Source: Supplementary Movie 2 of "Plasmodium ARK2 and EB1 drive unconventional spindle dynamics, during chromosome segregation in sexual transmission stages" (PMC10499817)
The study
The authors tag ARK2, a divergent Aurora-related kinase of the rodent malaria parasite Plasmodium berghei, and follow it in living parasites during the sexual stages that occur in the mosquito. During male gametogony, a gametocyte replicates its genome three times (1N to 8N) within about 8 min of activation, without nuclear division in between.

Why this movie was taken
It is part of the basic description of ARK2 during male gametogony, one of three short movies covering different times after activation; this one is from 3 to 4 min. Purified gametocytes were activated in ookinete medium and filmed live by fluorescence microscopy (63x oil objective). Green is ARK2-GFP, expressed from the endogenous gene; blue is DNA, presumably Hoechst as in the matching figures. Single panel, one cell, no drug or mutation. The file has 14 frames; the frame interval is not stated for this movie (5 s in the related figure stills), and no clock or scale bar is visible in the frames supplied. GFP bleaches after 2 to 3 min of imaging, so movies are short.

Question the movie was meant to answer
How is ARK2-GFP arranged relative to the DNA at this stage, and does its shape, number or position change over time?

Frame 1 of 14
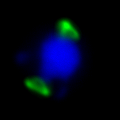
The cell is a male gametocyte of *Plasmodium berghei*, partway through a rush from 1N to 8N. In this parasite mitosis is closed: the nuclear envelope stays intact, and spindles built inside it attach to poles that are coupled across the envelope to basal bodies, where the flagellar axonemes assemble. Three rounds of replication and spindle formation follow one another without the nucleus dividing, so one nucleus comes to hold several spindles. Aurora-related kinases in other eukaryotes regulate spindle assembly and chromosome attachment. The movie asks where ARK2-GFP, made from its own gene, sits relative to the DNA and whether that arrangement changes.

At 3 to 4 min after activation, one main DNA mass has two ARK2 assemblies at nearly opposite edges. This suggests that an earlier spindle has already separated, though that event precedes the movie. Each assembly is elongated rather than a point. One has two brighter ends joined by weaker signal, as expected if ARK2 is spreading along a new short spindle; the other is dominated by one bright focus with a tapering extension. Probably both are second-round spindles, which expansion microscopy places a few minutes after the first (PMC8789139), but without a microtubule or kinetochore marker this remains an inference.

Two much fainter DNA-stained bodies flank the mass, a round one and a curved tail. They may be nuclear lobes, since this nucleus is known to be lobulated (PMC8789139), or organelle DNA.

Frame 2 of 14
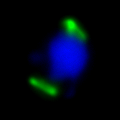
The lower ARK2 assembly, the one with two bright ends, is settling into a bar: its broad, hollow-looking oval has become a narrow, straight rod, slightly longer, with ARK2 still enriched at both ends and continuous between them. This fits a short spindle with ARK2 along its length and concentrated toward both ends. The partner across the nucleus has also lost most of its looped outline, leaving one dominant focus and a single weaker arm, so its two ends remain unequal.

Both assemblies slimming together could mean that ARK2 is gathering onto a more compact microtubule bundle. A change in tilt or focus could do the same, especially as the whole cell shifted between frames, so spindle elongation is not yet established. ARK2 still forms two assemblies and the DNA is still one mass, with no sign of segregation. Both spindles lie at the DNA's edge rather than through it, as expected if they sit near the nuclear envelope.

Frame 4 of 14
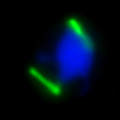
Both ARK2 assemblies are now lengthening into thin rods, which strengthens the case for elongating spindles. The lower rod has grown by roughly a quarter, stepwise in the same direction, and has narrowed. The upper one has gained more: its compact focus has drawn out into a bright streak, and its weaker arms have merged into a single tail along the DNA margin. Probably microtubules are growing or sliding within each bundle and pushing its poles apart, with ARK2 staying on the lattice throughout.

Both spindles change together, as expected if they share one nuclear cell-cycle state. However, they run roughly parallel, so a tilt of the whole nucleus could also lengthen both in projection.

ARK2 remains uneven, with more at the lower rod's inner end and in the upper rod's outer half. The DNA mass has narrowed and tapers toward the upper spindle, but it remains undivided, and nothing shows chromatids separating.

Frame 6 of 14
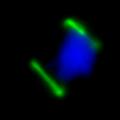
Both spindles are still elongating, and they now appear to move independently. The lower ARK2 rod lengthens by about another fifth, at a steady pace, staying straight and thin, with a clear focus at the end nearest the DNA. Its shaft keeps roughly three quarters of the brightness of its ends, nearly the same proportion as before, so ARK2 still occupies the whole rod and shows no clear withdrawal from its middle. Absolute brightness cannot be followed, because the display appears to be rescaled in each frame.

The upper rod gains a little less, roughly 15%, but its weak tail now ends in a distinct faint focus beyond a dimmer stretch. This makes it look more like a two-poled spindle, with the far end dimmer or out of focus.

The two rods swing in opposite directions, which weakens my earlier alternative that one tilt of the whole nucleus lengthens both. Probably the poles slide along the nuclear envelope as they separate.

The main DNA mass stays single, set back from most of the lower rod, so spindle elongation is not yet matched by visible chromatin separation.

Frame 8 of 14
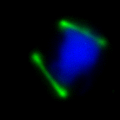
ARK2 is now withdrawing from the middle of each spindle and collecting at its two ends, while both spindles keep elongating by roughly 15%. The lower rod has changed from a nearly even bar into a dumbbell: its middle falls from about 70% to under 40% of the brightness of its ends, mostly in the second step, leaving a thin, dim bridge. The upper spindle has lost its bright inner stretch, and its weak far end has sharpened, which supports the two-poled reading. Because the middle loses signal relative to the ends within the same frame, uniform bleaching cannot explain it.

ARK2 probably moves poleward on the half-spindles, or leaves the middle while staying at the poles. Kinetochores need not carry it: in the authors' companion recording of an earlier spindle, ARK2 leaves the middle while the kinetochore protein NDC80 still bridges it, and NDC80 splits a little later. The rods still swing oppositely, consistent with poles sliding along the envelope. The bridges remain continuous, so separation is incomplete.

The faint round DNA-stained body that lay between the spindles has now merged with the flank of the main mass, perhaps a nuclear lobe drawn in or turned behind it. The main mass shows no division.

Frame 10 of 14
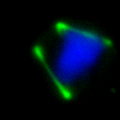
Both spindles continue into a late, anaphase-like stretch at an undiminished pace. Their ARK2 foci move about 15 to 20% further apart in two even steps, so the poles have not reached a stopping point.

In the lower spindle, ARK2 keeps clearing from the shaft. The faintest bridge lies nearer the outer end, leaving comet-shaped caps, the inner one with the longer tail. Clearance is less complete in the upper spindle, where a patch remains mid-shaft beside the DNA, with a weak gap before the dimmer focus. ARK2 is probably still leaving the overlap zone with the half-spindles, though kinetochore association is untested here.

The rods also continue to swing oppositely. On one side, neighbouring poles from different spindles come roughly a quarter closer, while those on the other side stay far apart. Probably elongating spindles slide their poles around a confined, intact envelope.

The DNA remains one mass between the spindles, with the poles beyond its edge, so ARK2 splitting still precedes any visible chromatin division.

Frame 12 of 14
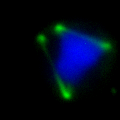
The two spindles now part ways: the lower one continues its anaphase-like elongation, while the upper one shows no net gain. The lower spindle lengthens by a further 14% or so in two similar steps. Nearly all of that motion comes from the outer pole, which travels along a curved path and closes the gap to its upper neighbour by over a third. That strengthens the idea of poles sliding around a confined envelope. The upper spindle lengthens briefly and then returns to its earlier projected length, perhaps because it has reached its limit or tilted; the mid-shaft patch merging into its far focus also draws the centre of that focus inward.

ARK2 also clears further from both midzones. The lower bridge drops from about a quarter to a tenth of the brightness of its poles and is barely visible, and its outer cap has rounded up as its tail faded. The upper mid-shaft patch now merges with the far focus, as expected if ARK2 moves poleward.

The DNA remains one mass, its corners pointing toward three of the four poles, possibly reflecting attachment, but without visible division.

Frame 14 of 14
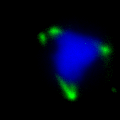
ARK2 has now split into four separate foci, one at each end of the two spindles. The faint lower bridge fades first to a trace and then drops below detection, while the upper spindle clears from its middle outward. Diffuse nuclear haze has also been cut off by the rescaled display, so a very thin residual bridge could be hidden, but no continuous ARK2 link can be seen.

Elongation is slowing: the lower spindle gains only about 4%, mostly in the first step. The upper one gains about 6%, so its earlier pause was not a final limit. Neighbouring poles of different spindles come together by another third, mainly through the upper spindle's pole, and the opposite pair also approaches. This fits poles sliding around a confined envelope; in other work, basal bodies stay attached to the poles and are moved around the envelope at each division (PMC8789139).

The lower inner cap keeps its tail and broadens toward the DNA, perhaps a half-spindle fanning onto chromatin. Probably each focus marks a pole for the third round, though no new spindle is visible. The DNA remains one lobed mass, so ARK2 partitioning occurs without visible nuclear division.

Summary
In *Plasmodium berghei*, mitosis is closed: spindles form inside an intact envelope, with their poles tied to basal bodies outside. This male gametocyte, 3 to 4 min after activation, starts with two short ARK2 assemblies on opposite sides of one main DNA mass, probably second-round spindles. By frame 4 both are thin rods. They lengthen through frame 10, and the lower reaches nearly three times its starting projected length by frame 14. From about frame 8, ARK2 clears from each midzone and gathers at the ends, leaving four foci by frame 14, when elongation slows. At 5 s per frame, as in the related stills, this would take about 65 s, with clearance filling roughly the last 30 s. Probably microtubule growth or sliding drives the poles apart along the envelope while ARK2 gathers at the poles. The main DNA mass changes shape and a faint neighbouring DNA-stained body merges with its outline, but the mass never visibly divides, so spindles separate inside one undivided nucleus.

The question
ARK2 lies at the edge of the DNA, in spindle-like structures, and changes in shape, number and position. Two compact assemblies (frame 1) become rods (frame 4), then dumbbells (frames 8 and 10), then four foci (frame 14), while from frame 4 to frame 10 the rods swing in opposite directions. For arrangement and change over time, the answer is clear in this one cell. Identity is only partly answered: without microtubule, kinetochore or basal body markers, I infer spindles, poles and the second round. A single focal view could hide other foci. Brightness appears rescaled in each frame, so total ARK2 and bleaching cannot be followed, and a thin residual bridge could be hidden. The movie does not show what ARK2 does.

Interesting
The two spindles elongate and split nearly in step. A shared nuclear kinase state could set this timing, but confidence is low to moderate: in the authors' 6 to 8 min recording some ARK2 bridges are still intact while isolated foci are already present, and NDC80 work describes later rounds as non-synchronous (PMC7340582). Score paired spindles in many cells and perturb mitotic kinases.

ARK2 may clear from the midzone ahead of the kinetochores. In the authors' two-colour recording of a single spindle, ARK2 splits in two while NDC80 still bridges the middle. Whether this holds for these two spindles is untested; film ARK2 with NDC80 at 3 to 4 min.

Poles from different spindles converge on one side: their gap shrinks by about four-fifths from frame 1 to frame 14, while the opposite pair stays far apart. A confined envelope, or basal bodies clustered to bring axonemes together, could cause this. The approach is clear in projection; the cause is speculative. Image in 3D with basal body and envelope markers, or use expansion microscopy.

ARK2 partitions unequally: the lower spindle's inner pole keeps a bright, tailed cap in frame 14, while its outer pole is small. Old and new poles might differ, or one may be out of focus; low confidence. Measure total ARK2 per pole in z-stacks, and use FRAP to test its exchange.

